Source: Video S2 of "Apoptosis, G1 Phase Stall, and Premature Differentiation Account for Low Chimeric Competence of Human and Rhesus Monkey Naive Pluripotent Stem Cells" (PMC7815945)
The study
The authors inject mouse, rhesus monkey and human naive pluripotent stem cells into rabbit and cynomolgus monkey embryos and test how well they colonize the host.

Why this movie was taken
It follows the fate of injected rhesus cells in a living host. Ten rhesus embryo-derived stem cells (line LyonES-tGFP-(S3)), converted towards naive pluripotency (probably with the 4i/L/b medium), were injected into a rabbit embryo at the morula stage (E2). The donor cells carry a tau-GFP transgene (green); the host is not labelled with GFP. The grey channel is not explained, and fresh rabbit embryos are autofluorescent. Two-photon microscopy, one panel, embryo cultured in vitro and followed for 48–72 h; in this culture morulas develop into blastocysts. Frame interval and scale are not given, and no clock is printed.

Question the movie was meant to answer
What happens to the injected cells, in number and position, as the host embryo develops?

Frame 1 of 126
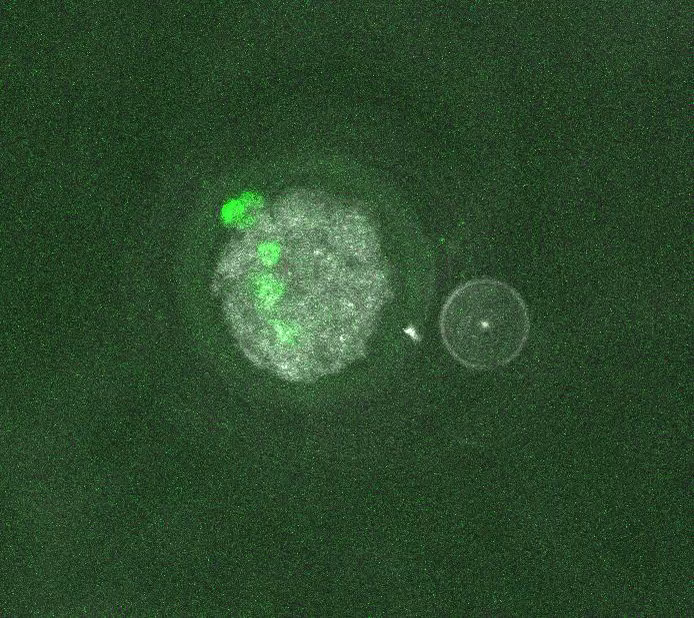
The host is a rabbit morula, a ball of blastomeres that must compact, seal its outer layer into trophoblast and pump fluid inward to form a blastocyst, leaving the inner cell mass as the pluripotent compartment. Into it were placed ten rhesus cells pushed towards naive pluripotency. Their tau-GFP binds microtubules and so marks the donor cell bodies, while the unlabelled host probably shows up by its own autofluorescence. To colonize, donor cells must adhere to blastomeres of a distant species, survive, keep dividing and end up in the inner cell mass; cells that fail any step should stagnate, die or be left outside.

At the start the host is still a solid, gently lobed mass with no cavity, as expected of a morula. The donor cells have not yet become one group: a bright cluster of perhaps two or three sits at the embryo's margin, largely outside the host mass, probably in the space beneath the embryo's coat, while three dimmer GFP patches lie in a row within its outline. Those three may be wedged between blastomeres or resting on the surface, since one view does not settle depth, and their dimness could mean deeper position or less tau-GFP. Fewer than ten cells can be resolved, though patches may hold several and others may lie out of view.

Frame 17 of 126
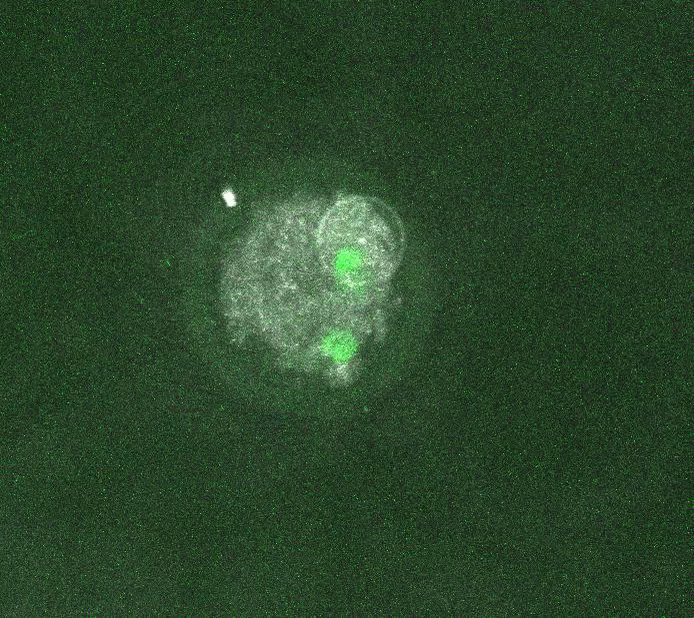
The donor cells are failing to expand at this early stage: the tau-GFP signal has come down to two main patches and covers about 40% less area than at the start, so loss or defocus outweighs any proliferation. The whole embryo has turned by roughly half a revolution, carrying the donor cells and the debris beside it in the same direction. Their changed positions therefore mostly reflect passive rolling, probably with its coat, rather than migration.

Relative to the host, the marginal group stretched, broke into one larger body and two small GFP-positive pieces, then left a single rounded cell, which now overlaps the host's edge. This could be fragmentation of dying cells, or separation with some leaving the imaged depth. Of the inner row, two patches drew together into one group, perhaps by donor–donor adhesion, while the third faded from view.

The host has no visible blastocoel; the ring over it is an optical pattern, not a cavity. Its edge is more lobed, perhaps from blastomeres rounding to divide or incomplete compaction.

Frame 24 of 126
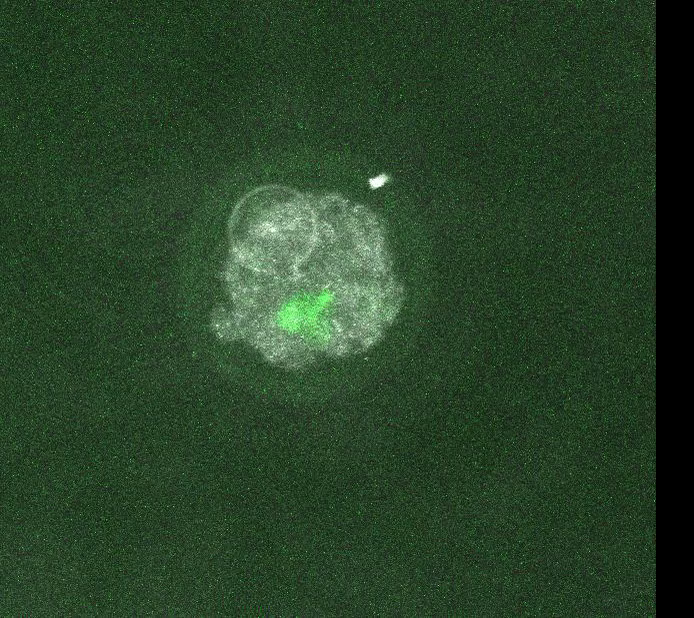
The surviving donor cells are gathering into one group: the two separate tau-GFP patches have become a single irregular cluster lying within the host's outline. The rounded cell at the host's edge first dimmed and spread, then appeared as a strand reaching toward the other patch, and the two met and stayed together. The embryo kept rolling, by a further 80° or so, but turning in the image plane would preserve their spacing. The edge cell also left the small host protrusion it had lain beside, so it shifted relative to the host. Donor–donor adhesion, perhaps through E-cadherin, or squeezing by host blastomeres could explain this. Tilting that superimposes cells at different depths remains possible, so integration is not established.

The combined GFP area is about 10% smaller than before, so gathering rather than proliferation explains the larger patch. The host remains a lumpy morula of the same diameter with no visible cavity.

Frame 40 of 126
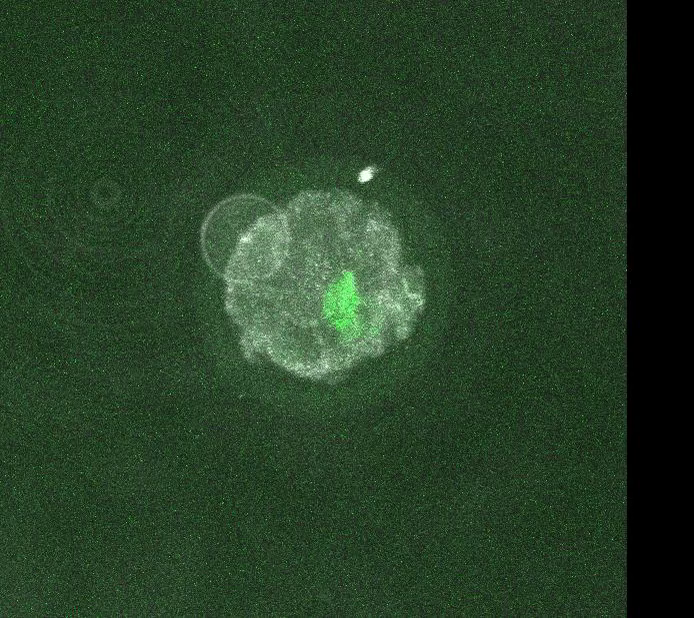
The host appears to be beginning the morula-to-blastocyst transition. Its body has changed from evenly granular to a dimmer interior within a brighter, smoother rim, most clearly along the side away from the donor cells. Outer blastomeres are probably flattening and sealing into trophoblast, whose sodium-driven water transport would open fluid spaces inside. The body has widened by only about 7%, so this is at most early cavitation, and redistribution of autofluorescent cytoplasm could look similar. Lumpy cell groups still bulge from the margin, perhaps blastomeres left out of compaction.

The donor cells remain together but keep rearranging: their cluster split into two lobes still in contact, extended a small knob, then drew into a compact, elongated group with a dim tail. These changes suggest motile, mutually adherent cells, though tilting would also alter their outline. The tau-GFP area rises by about a third midway, when the group is spread out, then falls back close to its starting value, so there is no lasting expansion. The host stops rolling and turns back by about 25°. The cluster follows in the same direction but shifts further than the marginal bulges, probably through tilting or some displacement within the embryo.

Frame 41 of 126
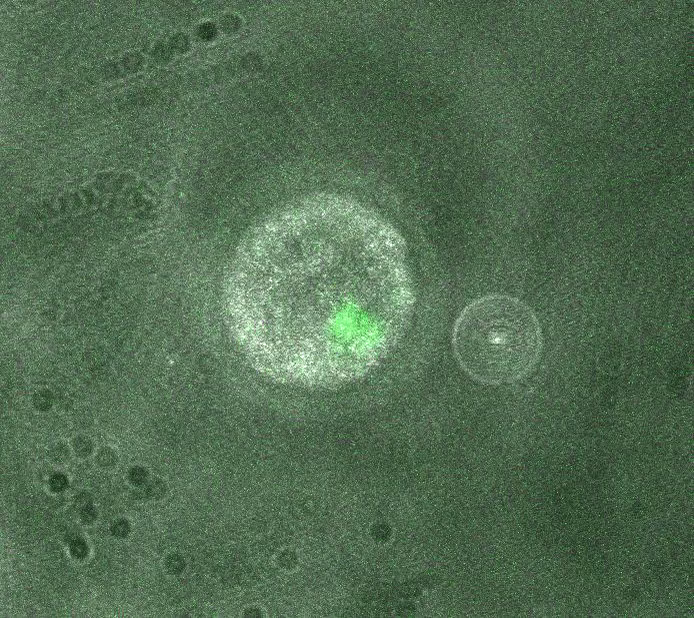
The host now looks like a better-sealed embryo: its lumpy margin has given way to a smooth, nearly circular outline with a bright granular rim around a dimmer centre. That fits outer blastomeres compacting and flattening into trophoblast, perhaps pressed against the coat, with early cavitation possible. However, the field, background and surroundings all change in this single step, so recording was probably interrupted and restarted at a different setting or depth. An unknown time may have passed, and a new optical plane alone could hide the bulges. The host's diameter is essentially unchanged, so no expanded blastocoel has formed.

The donor cells persist as one group near the host's periphery, still within its outline. Their tau-GFP patch is rounder and more diffuse but no larger in area, which could reflect a change of focus or of detection setting; it is not evidence of proliferation.

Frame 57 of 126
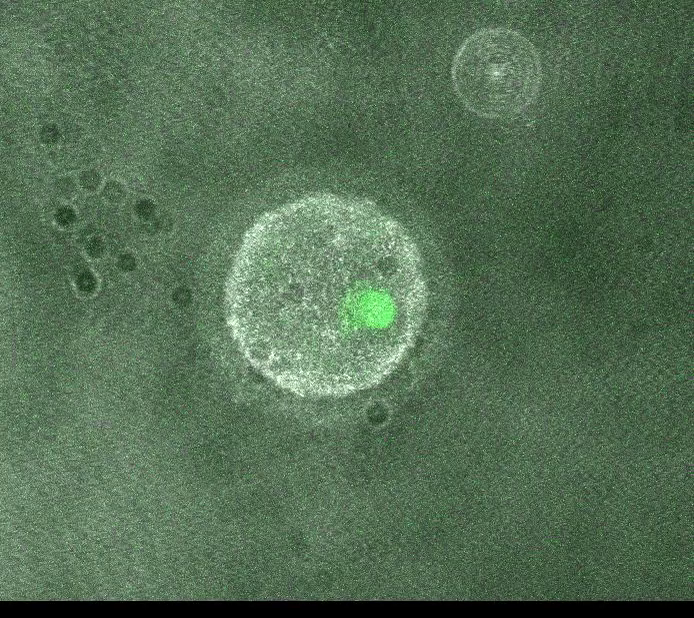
The host is now probably inflating as an early blastocyst. Its diameter rises by about 8–9%, or roughly a quarter in volume if it is near-spherical, and it does so steadily, while the thick granular rim becomes a thinner, sharper and more continuous bright line. That fits outer cells stretching into a sealed trophoblast and being pressed against the coat as ion pumping draws water inward, so the line may be trophoblast and coat together. The sharpening continues after the recording break, so the smooth outline was not just a new focal plane. The centre stays grainy, with no clearly bounded blastocoel or inner cell mass, so expansion is modest at most.

The donor cells stay together just inside the rim but do not expand. Their broad, diffuse tau-GFP patch contracts into a brighter rounded body with a dim fringe on its inward side. They may be adhering tightly or rounding up, for division or under stress; refocusing could add brightness. After an early small shift the group barely moves, suggesting that rolling has slowed and that it is held in place. No daughter cells spread into the host.

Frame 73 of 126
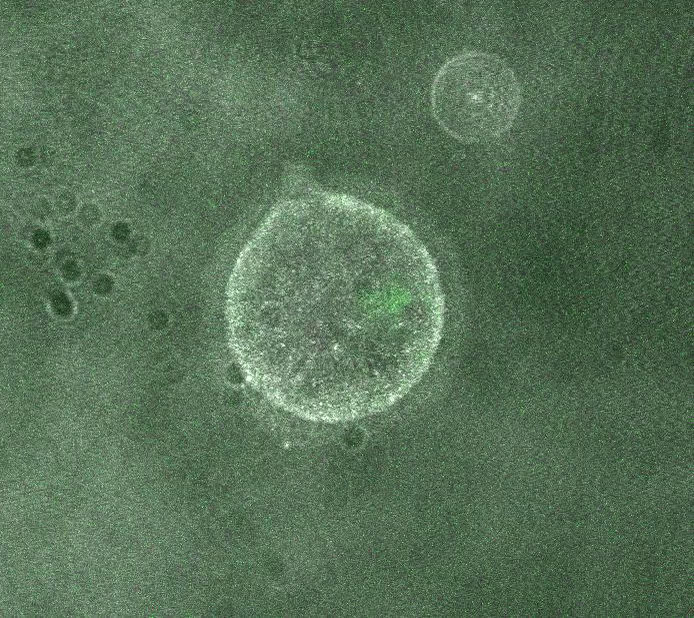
The host is now inflating more convincingly as a blastocyst. Its diameter grows by roughly 11%, or about a third in volume if it is near-spherical. The growth is no longer smooth: it swells to a peak and then shrinks by about 6% in diameter within a single frame before filling again, the first sign that the embryo can lose fluid abruptly. The rim, probably stretched trophoblast against its coat, stays continuous as the centre becomes darker and patchier, consistent with a sealed epithelium pumping fluid inward. No distinct inner cell mass or sharply bounded cavity is visible yet. Late on, one stretch of the wall flattens and a small, faint protrusion appears outside it, perhaps a bleb, an extruded cell or the coat beginning to give way.

The donor cells are losing ground as the host grows. Their compact tau-GFP body loosens into an irregular, sometimes two-lobed patch, then shrinks and fades without scattering cells. Brightness dips and partly recovers on the way, so changing depth contributes, but death or tau-GFP loss is also possible. The group remains near the same wall, so it is probably being carried by the expansion rather than migrating.

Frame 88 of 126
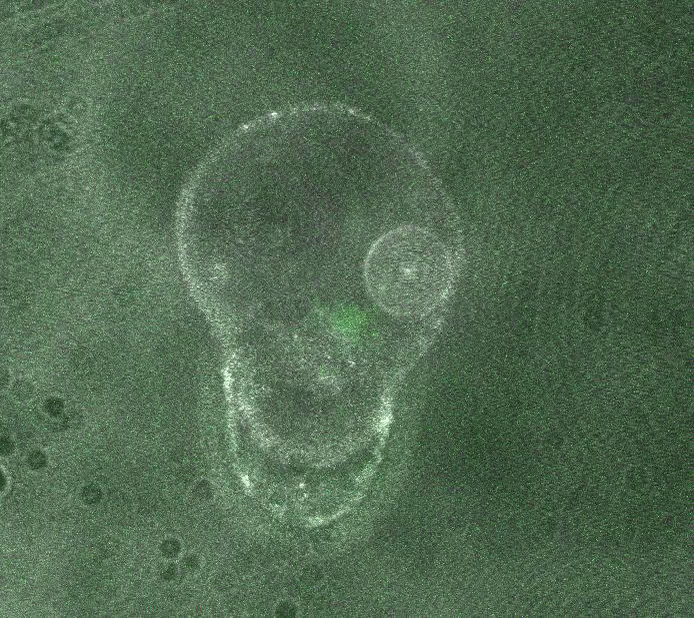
The blastocyst is hatching: fluid pressure drives it out through a breach in its coat, at the spot where the small protrusion appeared. A lobe bulges out in the first frame of this interval, but it does not grow smoothly. It shrinks back at least three times, around frames 77, 82 and 87, and refills each time, ending much wider than the part still enclosed. Inflation and partial collapse therefore work the embryo outward in strokes. The lobe's thin wall and dark interior fit stretched trophoblast around an expanding blastocoel. Later the rear of the embryo pulls away from the bright shell, which has narrowed as it emptied, leaving a cup with a few granules; much of the bright rim was thus coat. The breach could be a weak point left by injection, though that is a guess.

The donor cells do not multiply. Their tau-GFP patch brightens again and briefly shows two touching lobes, so the earlier fading was partly a depth effect, then becomes a single dim, diffuse patch. It ends near the junction between the clear lobe and the granular region, probably carried there as the embryo slides outward. That granular region might include inner cell mass, but integration is not shown.

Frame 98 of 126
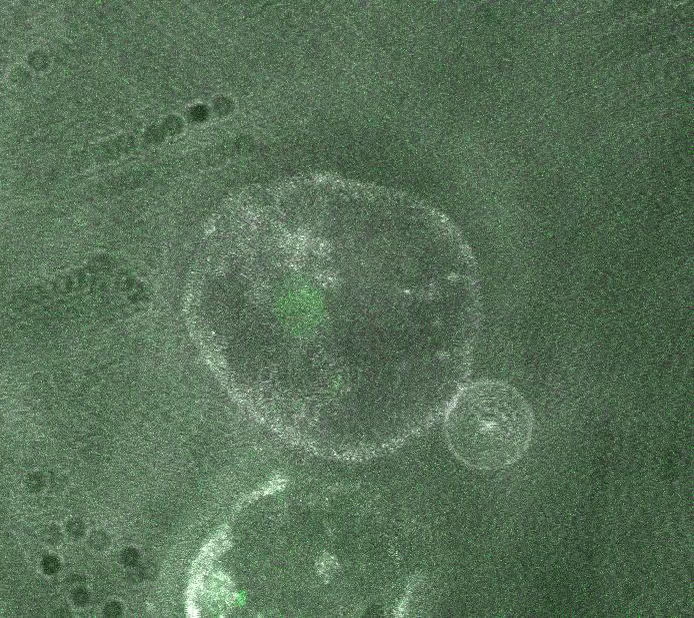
The blastocyst completes hatching, leaving its coat behind as a torn shell. The enclosed rear slips through the breach, and the freed embryo rounds up around a dark, fluid-filled interior. The pulsing continues: the emerged lobe narrows and reinflates, narrows again just before release, and then the whole free embryo swells and shrinks by about a sixth in diameter in one frame while its wall looks thicker. This is probably partial collapse, as trophoblast leaks fluid or contracts, although a different plane could contribute.

The donor cells leave with the host but show no net expansion. Their tau-GFP brightens into a sharp two-lobed patch, then fades to one diffuse patch, probably because their depth changes as the embryo turns. A tiny GFP speck appears apart from them, perhaps a cell or fragment. The main group ends beside a granular host clump that may be inner cell mass, but overlap in depth could bring them together. Another small GFP-positive spot stays at the edge of granular material in the shell. It may be donor material that was excluded, but in another movie of this series the shed shell also carries a broad patch in the same channel, so autofluorescent shell material is a real alternative.

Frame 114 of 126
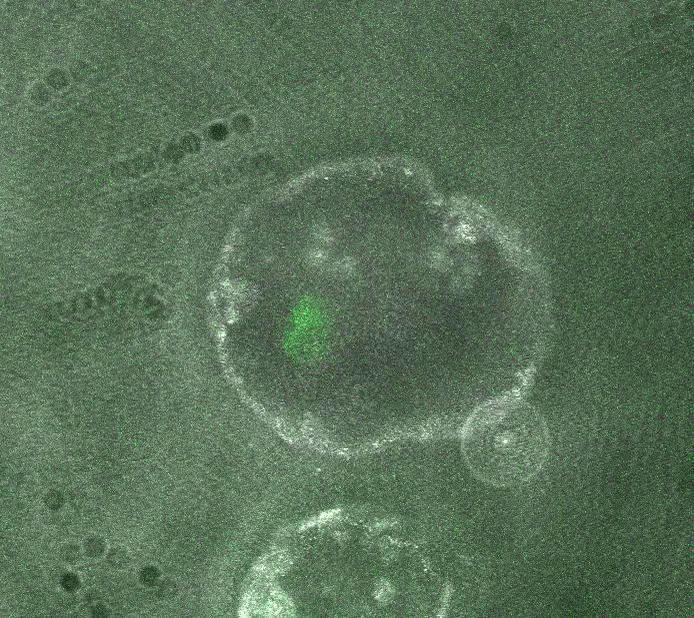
The freed blastocyst is pulsing, repeatedly filling with fluid and collapsing. It swells, shrinks back, then inflates to about one and a half times its collapsed diameter, holds near that size, and loses a fifth to a quarter of its diameter. At full size the wall is thin and faint; after the last collapse it is thicker and dented, as expected when a stretched trophoblast leaks fluid and recoils. This supports partial collapse as the cause of the earlier shrinkage. Sodium-driven pumping probably refills the cavity until junctions give way or cells contract.

The donor cells survive as one group but show no net expansion. Their tau-GFP nearly vanishes in the swollen embryo, then returns as a bright, sharp two-lobed patch while the embryo is still nearly fully swollen, and dims to a blurred two-lobed patch when it collapses. The signal therefore does not simply follow inflation. Such a sudden return cannot be regrowth, so changing depth largely explains the fading, as the host tilts or the imaged plane shifts; different host clumps sharpen at the same step. The group now overlies the dark cavity, apart from the granular host clumps, which weakens the hint that it had joined an inner cell mass. It may cling to the wall above or below this plane.

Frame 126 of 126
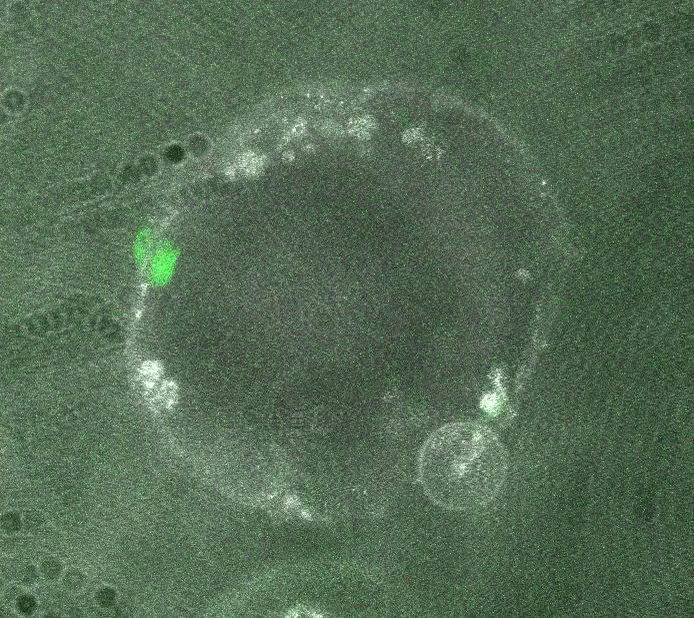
The donor cells end the movie as one small group at the blastocyst wall, with no sign of net expansion. Their tau-GFP brightens, almost vanishes in one swollen phase, then returns as two lobes that come to straddle the trophoblast line, one on the cavity side and, by the end, a dimmer one on the outer side. They hold that place through the last collapse and refill, which supports adhesion to the wall, as suspected earlier. Host rolling probably brought them to the visible edge, so this need not be migration.

A band of granular host clumps lines the wall nearby and may include inner cell mass, but the donor cells sit apart from it. A separate, much smaller GFP speck comes into view late, first over the cavity and then near the opposite wall, and is faint again at the end; whether it is the speck seen during hatching cannot be told.

The host keeps pumping: it grows by somewhat over a third overall, with several small shrinkages and a final one of about 15%. The host thus forms and hatches a blastocyst while a few donor cells persist, without visible colonization.

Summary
A rabbit morula becomes a blastocyst when outer cells seal into trophoblast and pump fluid inward. Injected rhesus cells must adhere, survive, divide and join the inner cell mass to contribute. No clock is printed, so times are frame numbers within a 48–72 h culture.

At frame 1 the host is solid, and the donor cells form a marginal cluster plus three dimmer patches. By frame 24 the visible donor cells have gathered into one group. By frame 40 the host's interior dims, perhaps with early cavitation; recording is probably interrupted before frame 41. The host expands modestly to frame 57 and more clearly by frame 73, breaches its coat by frame 74, works outward with repeated partial collapses, and is free by frame 98. It goes on collapsing and refilling, ending more than twice its starting diameter. The tau-GFP group fades and returns, partly through changing depth, and ends as two lobes at the blastocyst wall at frame 126.

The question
The movie answers this partly. The donor cells do not visibly expand: several patches at frame 1 become one group by frame 24, and only two lobes and a possible speck remain at frame 126, while the host cavitates, hatches and grows. The main group's tau-GFP area at the end is under half of the starting total, whereas in the companion movie of mouse cells in a rabbit embryo the GFP area grows more than tenfold by hatching, so comparable growth here would have been seen. The group lies within the morula's outline at frames 40 and 57, near a granular clump at frame 98, and at the trophoblast, apart from the main host clumps, at frame 126. Colonization of an inner cell mass is therefore not seen. Exact number, division, death and depth remain unresolved, because cells overlap, the embryo turns and GFP loss would hide survivors. This is one embryo.

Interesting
1. The blastocyst collapses and refills, first slightly at frame 70, then during hatching (frames 77–94) and after it (frames 98–126). Trophoblast junctions may leak under tension, or cells may contract; in human blastocysts, where spontaneous collapse is also seen in time-lapse, the mechanism is still unclear (PMC10546075). I am confident of the size changes, not their cause; imaging stress could contribute. Junction and myosin reporters, a fluid tracer and unimaged controls would help.

2. The donor group appears to straddle the trophoblast (frames 123–126). It could be inserted in the epithelium, stuck to it, or superimposed in depth. Its retention through a collapse and refill makes attachment fairly likely; insertion is uncertain. Three-dimensional imaging with membrane, ZO-1 and CDX2 staining would distinguish these.

3. The host escapes where a protrusion first appeared (frames 73–88), and a GFP-positive spot stays in the shell (frame 98). In vivo, the rabbit zona disappears between days 3 and 4 while a mucin coat remains, but it does not dissolve in vitro (PMC6805156), so a cultured blastocyst has to break out, and the injection hole may have set the exit and let donor material be excluded. This is a guess; the spot could also be autofluorescent shell material, since another rhesus movie shows a broad patch in the same channel on its shed shell. Marking the hole, sham injection and donor-specific DNA or antibody tests would check it.

